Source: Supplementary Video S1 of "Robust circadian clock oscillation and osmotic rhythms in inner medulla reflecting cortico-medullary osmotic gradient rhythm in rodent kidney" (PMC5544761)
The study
The authors study the circadian clock in different regions of the rodent kidney (cortex, outer medulla, inner medulla). They use bioluminescence imaging of cultured mouse kidney, together with measurements of osmotic pressure, solutes and gene expression in dissected kidney tissue.

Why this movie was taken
It follows the clock protein PER2 in a whole slice, with the different regions in one field of view. The slice (250 µm thick) is from the kidney of a 12-week-old male PER2::Luciferase knock-in mouse, whose PER2 is fused to firefly luciferase. It is kept on a culture insert in medium containing luciferin. Greyscale brightness is light emitted by PER2::Luc; no other marker is shown. Single panel, high-sensitivity CCD camera, one image per hour, 72 frames. The clock at upper left reads hours:minutes:seconds, from 01:00:00 to 72:00:00, with 0 h the start of observation. Yellow scale bar 4 mm. The cortex is the outer zone of the slice and the medulla lies inside it.

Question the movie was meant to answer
Where in the kidney slice is PER2::Luc signal found, and how does it behave over time in each region?

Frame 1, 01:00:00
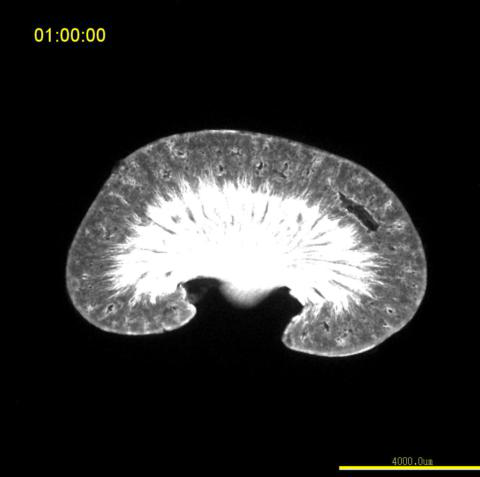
The kidney slice keeps its architecture in culture: an outer cortex of glomeruli and convoluted tubules surrounds the medulla, where loops of Henle, collecting ducts and vasa recta run in parallel toward the papilla at the hilum. In life these tubules build a salt and urea gradient that rises toward the papilla; cut off from blood flow and filtration, the slice probably cannot maintain it. Its cells carry their own clocks: CLOCK–BMAL1 drives *Per2*, and PER2 with CRY represses that drive, then is degraded, giving a cycle of about a day. Light reports PER2::Luc protein, though luciferin, ATP and oxygen supply also affect it. The movie asks whether cortex and medulla cycle alike.

One hour in, PER2::Luc is present throughout the slice but emission is far stronger in the medulla, which saturates the display, so differences between outer and inner medulla are hidden. Bright strands extend radially into the cortex, probably the straight tubules and collecting ducts of the medullary rays; the dark streaks between them are probably vessels or vascular bundles. The cortex glows weakly, with brighter rims around holes that are likely cross-cut vessels, and along the capsule edge. A single frame cannot give clock phase: the medulla may hold more PER2, be nearer its peak, or simply emit more efficiently.

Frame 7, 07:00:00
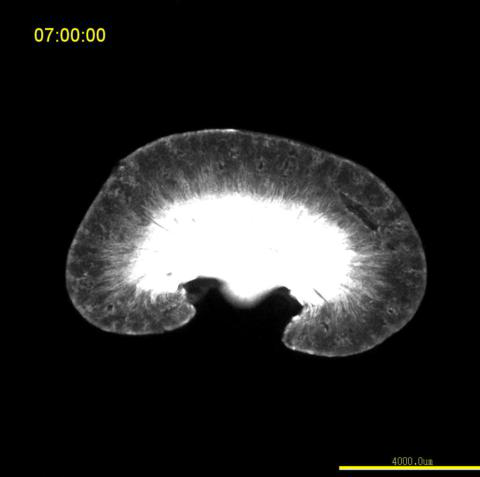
PER2::Luc is already falling wherever the display is not saturated. Most cortical cells dim steadily from the first hour, by about a quarter every three hours, while the convex cortex opposite the hilum holds until about 3 h; the bright rims around the cortical vessels fade too. From about 4 h the saturated zone also draws back from the medullary rays and outer medulla, whose straight tubules now show as graded strands. The medullary core gains light only briefly: its dark streaks mostly fill within the first hour or two, and the papilla's thin margin brightens by roughly 40% to about 4 h, then loses most of that gain by 7 h.

In the cortex, PER2 is probably being degraded faster than it is made, as in a clock's falling phase, though reduced ATP or failing proximal tubules, which need much oxygen, could also dim it. The brief medullary rise may be PER2 accumulation, luciferin soaking in, or a response to slicing and loss of the salt and urea gradient. Clipping hides what the rest of the core is doing, so six hours cannot establish a phase difference. The filled streaks may still be vessels, masked by scattered light from brighter neighbours.

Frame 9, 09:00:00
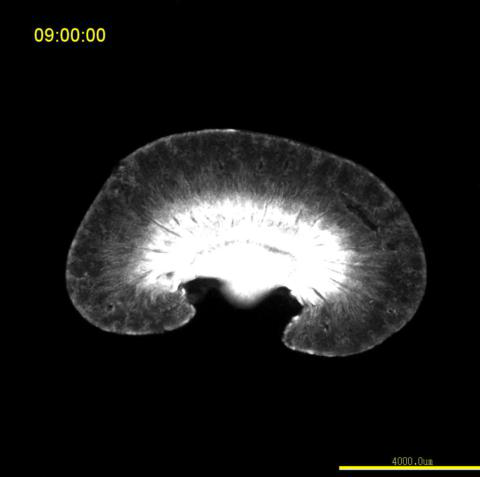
The outer medulla has now joined the cortex in losing PER2::Luc, while most of the inner medulla stays clipped, so any change there is hidden. The papilla's thin margin, which does not clip, dims by about a sixth in two hours, so the inner medulla may be declining too. Dark radial streaks reopen across the outer medulla, sparsely at 8 h and widely by 9 h, and the cortex and medullary rays keep dimming. This supports the earlier suspicion that the streaks are vessels, probably vasa recta bundles, masked by glare from neighbouring tubules.

A thin, dimmer arc also appears, first as a short segment and then almost spanning the medulla. It probably marks the junction of outer and inner medulla, where thin ascending limbs become thick ones; its cells may hold less PER2::Luc or have fallen below saturation sooner.

The decline thus becomes visible from outside inward, but the fading papillary margin suggests that starting brightness, rather than a later inner medullary clock, sets much of that order. Falling ATP or oxygen in the transport-heavy thick limbs remains possible; only a later rise would favour a clock.

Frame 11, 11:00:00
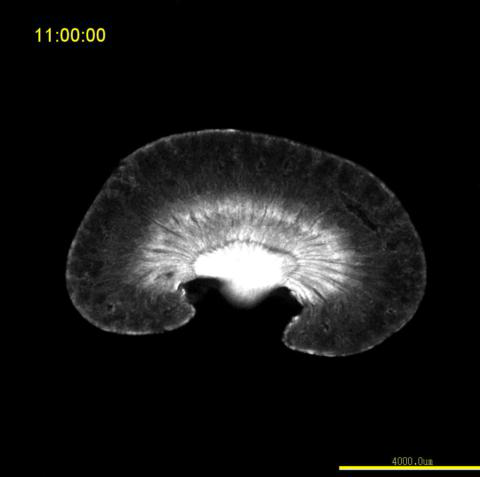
The outer and inner medulla now separate into two territories: outer medullary cells keep losing PER2::Luc, while most of the inner medulla still saturates the display. The outer medulla falls below saturation almost everywhere by 11 h, and the cortex dims in parallel, so degradation probably still outpaces synthesis in both. The bright core now ends abruptly at the arc, which strengthens its reading as the outer–inner medullary junction. The arc stays darker than the tissue on both sides, so its cells probably hold less PER2::Luc, or cells are sparser there.

The outer medulla is itself layered, with a dimmer band between two brighter ones, perhaps reflecting different mixes of thick limbs, collecting ducts and vessels. Its continuous dark streaks, converging on the junction, fit vascular bundles.

Inner medullary cells beside one lateral end of the junction have begun to dim, joining the papilla's margin, which keeps losing light. Clipping still hides whether the rest of the core is declining, so a later phase remains unproven.

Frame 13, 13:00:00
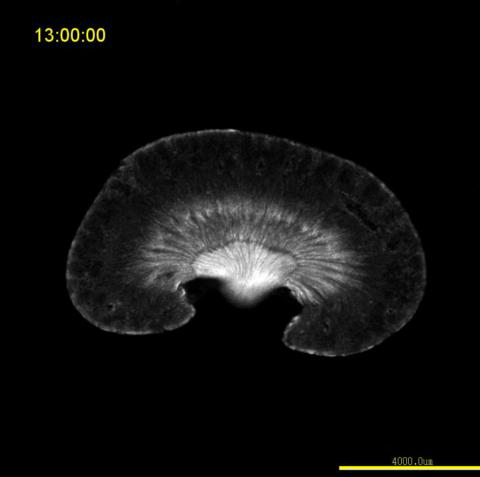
The inner medulla has now clearly joined the decline, so PER2::Luc is falling in every region of the slice. Its cells begin to drop out of saturation by 12 h, first near the junction, and by 13 h most of the core is graded, with only the base of the papilla and part of the pelvic edge still near saturation. PER2 is probably being degraded faster than it is replaced throughout the kidney, though a shared loss of luciferin or ATP could also lower all regions together.

With the glare reduced, the inner medulla shows fine strands converging on the papilla, finer than the outer medullary bundles. These fit collecting ducts, thin limbs and vasa recta, which this reporter cannot tell apart.

The core stays brightest, and brighter toward the papilla, so it either holds more PER2::Luc or is earlier in its fall. The outside-in order may thus partly reflect starting brightness; the timing of the troughs will be a better test of phase.

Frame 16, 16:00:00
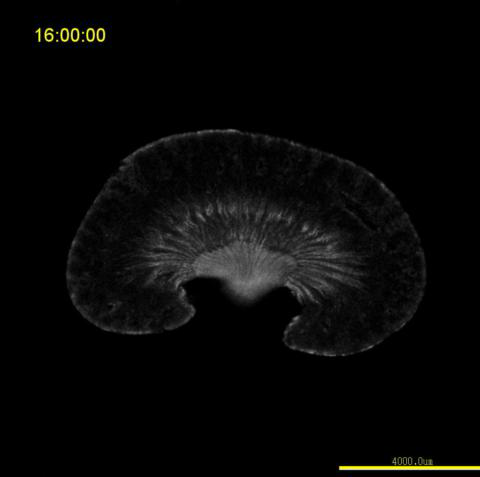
Outer and inner medulla are now losing PER2::Luc in almost equal proportion: in three hours each sheds a little over half of its displayed light, so the core drops from near saturation to a mid-level glow. The papilla's tip loses about half. The brightest outer medullary strands dim only slightly less, keeping nearly 60%, so they now approach the core.

Halving in roughly two and a half hours is what clearance of existing PER2 would look like once repression by PER2–CRY has cut new synthesis. But because the regions fall together and in proportion, a shared loss of luciferin or ATP would look much the same, and nothing in this interval yet requires a different clock in the inner medulla. The core is still brighter mainly because it started brighter; when each region bottoms out will be a better test of phase.

The cortical interior is now close to the display floor, having also lost roughly half of what remained, while a thin layer at the capsule keeps more light. No region has visibly started to rise.

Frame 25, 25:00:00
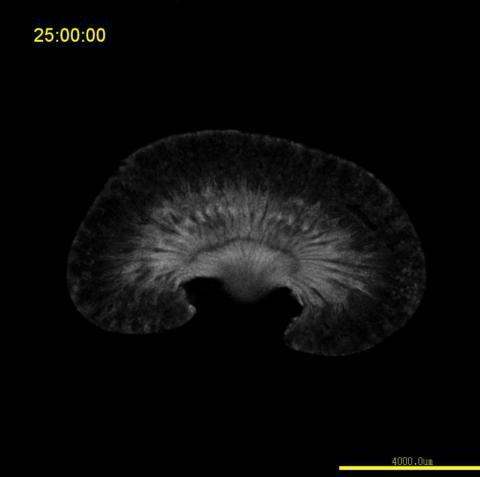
The kidney's cells have passed their trough and are making PER2::Luc again, so the earlier fall was not simply lost ATP, exhausted luciferin or dying tissue. Once PER2–CRY has been degraded, CLOCK–BMAL1 is probably freed to drive *Per2* in a new cycle.

Within the medulla the order follows anatomy. The rays turn at about 18 h and the outer medulla at 19–20 h, after losing a further quarter to a third since 16 h. The inner medulla keeps falling by more than half, turning at about 20 h beside the junction, 21 h in its centre and 22 h at the papilla's tip, then climbs steeply near the junction. The core's gradient has therefore reversed, dimmest at the papilla, which starting brightness alone cannot explain. This favours a later phase toward the papilla, by two to four hours from rays to tip, though slicing or altered osmolality could have set it.

The junction arc reappears dark as both its neighbours brighten. The cortex turns with the medulla, at about 20–21 h, and has since regained around half again its minimum light, most clearly in spots at one lateral edge. The capsular layer instead keeps dimming, so its cells may follow a different schedule.

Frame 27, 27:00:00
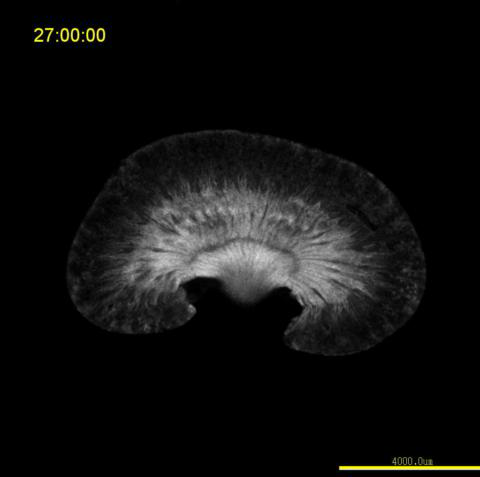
The whole kidney is now in the rising phase. Inner medullary cells just inside the junction, already ahead of the outer medulla at 25 h, add the most light and by 27 h are the brightest tissue in the slice. In proportion the climb is similar elsewhere: they gain about 60%, the outer medulla and medullary rays 50–60%, and the papilla's centre and tip 80–90%. Strong CLOCK–BMAL1 drive on *Per2*, while new PER2–CRY is still too scarce to repress it, would produce such a rise; the steeper inner medullary climb may reflect more reporter rather than a stronger rhythm.

The papilla stays dimmer than its base, so the phase lag persists, and its larger fractional gain fits cells that turned upward later. The rise appears to move toward the tip; this could be cells cycling at staggered phases, with no signal passing between them.

The junction arc stands out more because its cells gain less light, consistent with low reporter content or sparse cells. Cortical cells also gain about 40% in two hours, almost everywhere, so they are cycling too, but so close to the display floor that the rise is easily missed beside the medulla.

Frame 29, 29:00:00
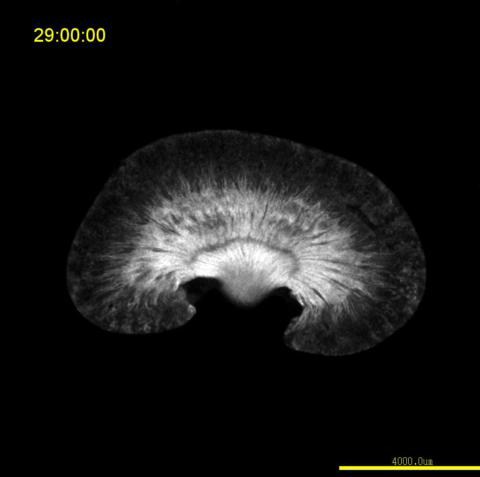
PER2::Luc is still building up through the whole kidney, so synthesis still outpaces degradation even in the outer medulla, eight to ten hours past its trough. Inner medullary cells just inside the junction approach saturation by 29 h, so the display will soon hide the timing and height of their peak. The outer medulla gains at least as much in proportion, over a third in two hours, especially beside the junction's lateral ends, so a larger inner medullary amplitude is not established.

The papilla's centre and tip brighten each hour yet remain behind its base, as a later phase predicts. Neighbouring strands rise together, suggesting that cells within a region stay well synchronised a day after slicing, whether or not they signal to each other.

The junction arc and the dimmer outer medullary band stay relatively dark in this rise, as in the earlier fall. That favours fewer reporting cells or less reporter per cell there over an opposite phase. Cortical cells keep pace, gaining about a third across nearly the whole cortex. The gain sharpens into bright spots, probably tubule profiles, so it is the cortex's own PER2::Luc and not only scattered medullary light.

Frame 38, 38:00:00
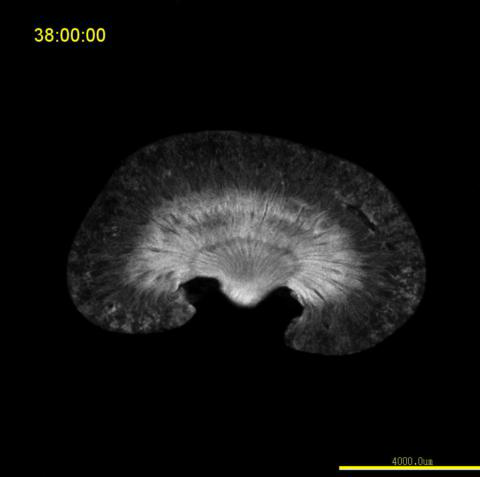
The kidney has completed its rise and the medulla has entered a second fall, probably because accumulated PER2–CRY is again repressing *Per2* while existing protein is degraded. PER2::Luc is greatest at about 31–32 h just inside the junction, where saturation blurs the peak, at 32–33 h in the outer medulla and inner medullary centre, and at 35 h at the papilla's tip.

Inner medullary cells fall fastest, losing about half of their light by 38 h and dropping below the outer medulla. The outer medulla, which turned first at the trough, now peaks an hour or so after the nearest inner medulla, so its early lead has not lasted. The tip, last to rise, stays bright as the tissue above it dims, so its later phase persists through the peak.

The cortex has risen to more than three times its trough, and is on a broad plateau at about 33–36 h while the inner medulla is already losing more than a quarter of its light. By 38 h most of it has begun to dim slightly, though scattered patches, possibly tubule clusters, are still gaining. Scattered medullary light cannot explain that timing; cortical cells probably cycle a few hours later here, or are also recovering from slicing.

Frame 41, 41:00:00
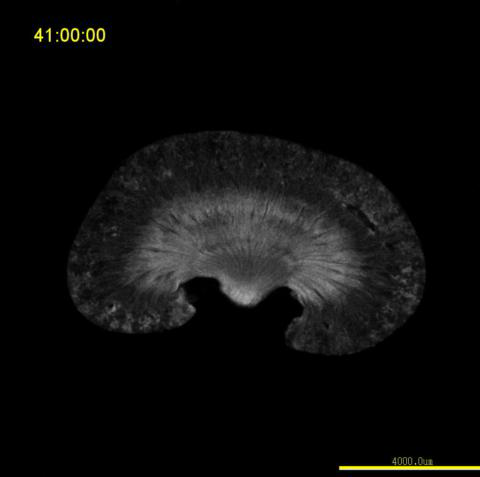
Medullary cells are still clearing PER2::Luc faster than they replace it, and the inner medulla has now fallen well below the outer medulla. Its centre, just above the papilla, loses nearly half its displayed light in three hours and becomes the medulla's darkest broad territory. The outer medulla also dims every hour, by over a third, especially around the midline, but keeps brighter strands at its lateral ends. This repeats the steep medullary fall seen around 16 h, about one day on, as expected if PER2–CRY repression is holding new synthesis down.

The papilla's tip loses about 30% but remains brightest, so the core again carries a gradient, probably because the tip's cells are earlier in their decline. The junction arc fades into its surroundings as the tissue on both sides dims, which fits cells with little reporter.

The cortex is falling too, but gently, by about a tenth, so its patches near the poles and lateral edge gain prominence without gaining light. Waning luciferin shared by the slice would dim all regions in proportion, so the gentler fall suggests a shallower or later cortical rhythm, or slow recovery beneath it.

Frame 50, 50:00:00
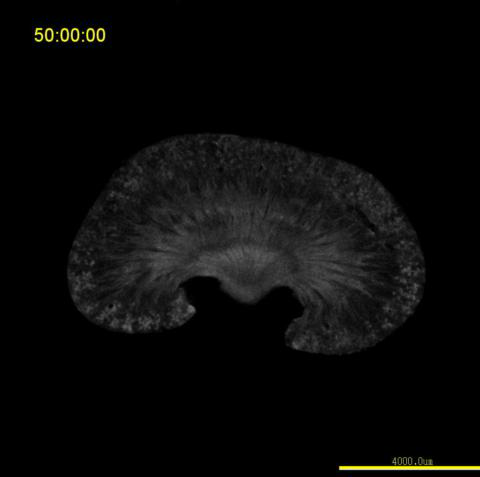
The kidney has passed its second trough and begun a third rise, so its cells are running a repeating clock rather than giving one response to slicing. PER2::Luc recovers as CLOCK–BMAL1 is probably freed from PER2–CRY again.

Inner medullary cells just inside the junction turn upward first in the medulla, at about 45 h, and are its brightest part by 50 h. That is about 25 h after their first trough. The outer medulla and rays turn at about 46–47 h, some 27–28 h after theirs, so the outer medulla now trails by one to two hours; its early lead was not stable, perhaps because its period is longer. The papilla's tip, brightest at 41 h, dims until about 48 h, so the core's gradient reverses as it did near 25 h. This repeat strengthens the case for a later phase toward the tip. The junction arc re-emerges as its neighbours brighten.

The cortex dims until about 45–46 h and then gains about a fifth by 50 h across nearly its whole area. Its trough is shallow, only about a quarter below its peak, so its rhythm is present but weaker than the medulla's.

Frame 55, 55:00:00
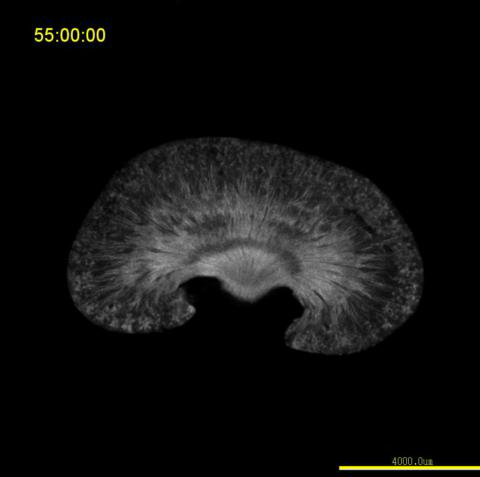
The kidney is now well into its third rise, with PER2::Luc increasing in every region and no clear fall yet, so CLOCK–BMAL1 drive probably still outpaces repression and degradation. Inner medullary cells just inside the junction lead but have started to slow, while the outer medulla and its rays nearly double their light, especially beside the junction's lateral ends. The medullary rise comes about a day after the previous one but is weaker: tissue near saturation at 29–31 h is only at mid-level by 55 h. Cells drifting out of step could cause this damping, as could declining tissue health.

The papilla's tip also climbs, and its rim is now brighter than the centre above it. Brightness and timing therefore part company here, since the rim turned upward later; it may be better supplied with oxygen, or hold more reporter in its papillary ducts and covering epithelium.

The junction arc gains least, so it darkens relative to its neighbours. Cortical cells brighten by almost 30% across nearly the whole cortex and already exceed their level at the previous peak. A shared loss of luciferin cannot explain medullary damping alongside that gain.

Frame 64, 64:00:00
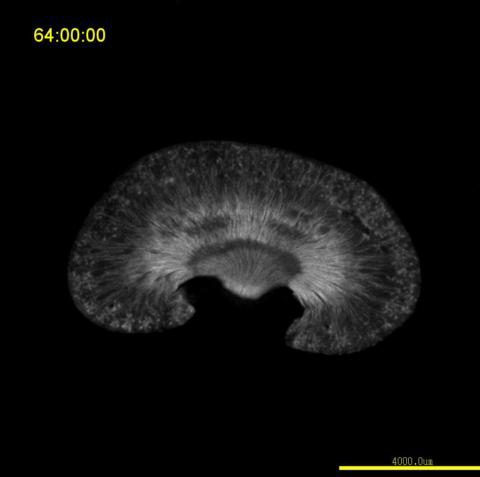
The kidney has passed its third PER2::Luc peak, and the medulla's two territories now separate in time. Inner medullary cells just inside the junction stop gaining at about 57–58 h, then fall steadily and drop well below the outer medulla by 64 h, probably because new PER2–CRY is again repressing *Per2*. The outer medulla keeps brightening to about 60 h and has since lost less than a fifth of its light. The inner medulla therefore leads by 2–3 h, extending the lead seen at the second peak and reversing the order of the first trough. A shorter inner medullary period would produce this steady drift, or the regions may still be settling after slicing; a shared loss of luciferin would not delay one region.

The inner medullary centre peaks at about 59 h and the papilla's rim at 60–61 h, so its later phase returns. The junction arc darkens and broadens inward while the outer medulla stays bright; it too peaks at about 57 h, so its cells cycle with the inner medulla, and low reporter content alone is too simple an explanation.

The cortex peaks close to the outer medulla, at about 59–60 h, and then dims by about a tenth. It therefore gains slightly as the core begins to fall, but joins the decline by 64 h.

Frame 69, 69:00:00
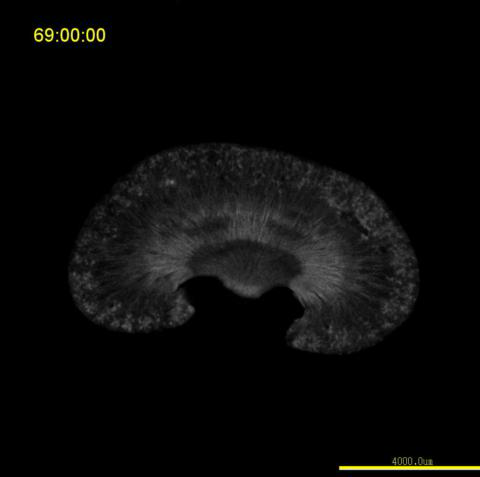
Medullary cells are deep in their third PER2::Luc fall, and the outer medulla has now joined it fully. Its strands and the medullary rays dim every hour, losing nearly half their displayed light by 69 h, probably as PER2–CRY keeps *Per2* repressed while existing protein is degraded. The inner medulla, which began falling first, loses over half and is now the darkest broad territory, and no part has visibly turned upward. This comes about a day after the fall that ended at 45–47 h, so a trough should be near.

The core dims until the junction arc nearly merges with it. This supports the arc's cells cycling in step with the inner medulla, at a lower level. The papilla's rim dims too but stays brighter than the centre, consistent with its later phase.

Cortical cells are falling as well, throughout the cortex, but lose only about a fifth. Patches at the poles and lateral edge therefore now rival the outer medulla without having brightened. Shared luciferin loss would not spare the cortex, so its PER2::Luc probably swings less, over a higher baseline, than the medulla's.

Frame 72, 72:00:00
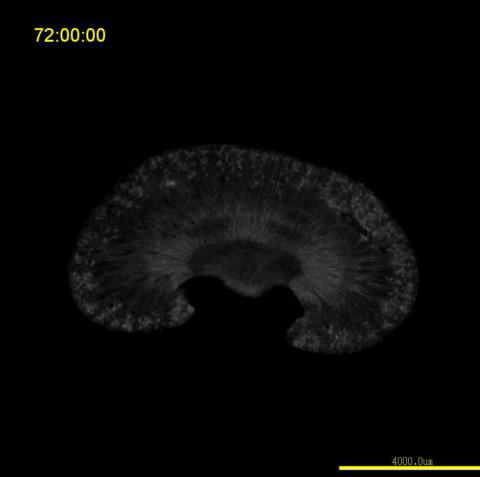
The kidney's cells end the movie still losing PER2::Luc, with no region clearly past its third trough. Outer medullary strands and rays fade every hour, losing roughly a third of their displayed light. The inner medulla loses a similar share of what little remains, but by less each hour, so it is probably close to its minimum, as expected about a day after the trough at 45–46 h. The outer medulla is following from a higher level, consistent with the inner medulla's lead. The papilla's rim fades too but stays brighter than its centre.

The cortex dims by only about an eighth, so its brightest patches now outshine most of the medulla, the reverse of the start. A shared loss of luciferin cannot cause that reversal.

Over three days, PER2 cycles roughly daily in cortex and medulla alike. The medullary rhythm is larger but damps, with the inner medulla drifting ahead of the outer; the cortical rhythm is shallower after its first recovery, rides on a rising baseline, and stays within a few hours of the medulla's. The movie does not show whether altered osmolality sets these differences.

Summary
Kidney cells carry their own clocks: CLOCK–BMAL1 drives *Per2*, and PER2 with CRY represses it until degraded. PER2::Luc light follows the protein, though luciferin, ATP and oxygen also affect it; in cultured fibroblasts luciferin supply alone alters the apparent amplitude and phase (PMC5117186). At 1 h the medulla saturated the display while the cortex glowed weakly. Signal then fell everywhere; the apparent outside-to-inside order largely reflects clipping, since from 13 to 16 h outer and inner medulla dimmed in equal proportion. The first trough came at about 19–20 h in the outer medulla, 20–21 h in the inner medulla and cortex, and 22 h at the papilla's tip. Peaks followed at 31–32 h just inside the junction, 32–33 h in the outer medulla, and about 35 h at the tip and in the cortex. The second trough was at 45–46 h in cortex and inner medulla, 47 h in the outer medulla and 48 h at the tip. The third peak was at 57–58 h in the inner medulla and about 60 h in the outer medulla, tip and cortex. All were still dimming at 72 h. Medullary peaks shrank, but the cortex's third peak exceeded its second by about 30%, so shared luciferin loss cannot explain the medullary damping; desynchrony or declining health could.

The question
PER2::Luc is found in all regions, first strongest in the medulla (1 h) and finally in cortical patches (72 h). Both cortex and medulla cycle roughly daily: falling at 13 h, high near 31–35 h, low near 45–47 h, high again near 57–60 h and low at 72 h. The medullary swing is larger and damps. The cortical swing is more than threefold at its first recovery, then shallower, over a rising baseline. Timing differs by a few hours: the papilla's tip usually lags, and the inner medulla, slightly later at the first trough, leads the outer medulla from the second peak on. The movie answers location and rhythmicity clearly and timing partly. Saturation hides the early inner medulla and blurs the second peak, the early cortical troughs lie near the display floor, and one slice gives no measure of variation. It does not show what causes the regional differences.

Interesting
1. The inner medulla went from trailing the outer medulla by about an hour at the first trough to leading by about one hour at the second peak and 2–3 h at the third. Successive turning points are about 25–26 h apart in the inner medulla and 27–28 h in the outer, so its clock may have a shorter period, or be resettling after slicing. The drift is fairly secure, the cause is not. Longer unsaturated recordings, with isolated regions at controlled osmolality, would separate these.

2. A dark arc at the probable outer–inner medullary junction darkened and broadened inward near 64 h, then almost merged with the core. Its cells glow less than their neighbours yet peak with the inner medulla, at about 57 h, rather than with the outer. They may be inner medullary thin limbs or ducts with little reporter, or sparse cells. Markers for thin and thick limbs, with single-cell traces, would test it.

3. Cortical cells cycle too, but lose far less light than the medulla in the second and third falls, so patches come to stand out at each medullary trough without brightening then. Patches may be tubule clusters with a smaller swing or mixed phases, or cells recovering or dedifferentiating after injury, which would lift the baseline. The rhythm is clear, the meaning of the rising baseline uncertain. Staining for tubule and injury markers, alongside a constitutive luciferase control, would distinguish these.

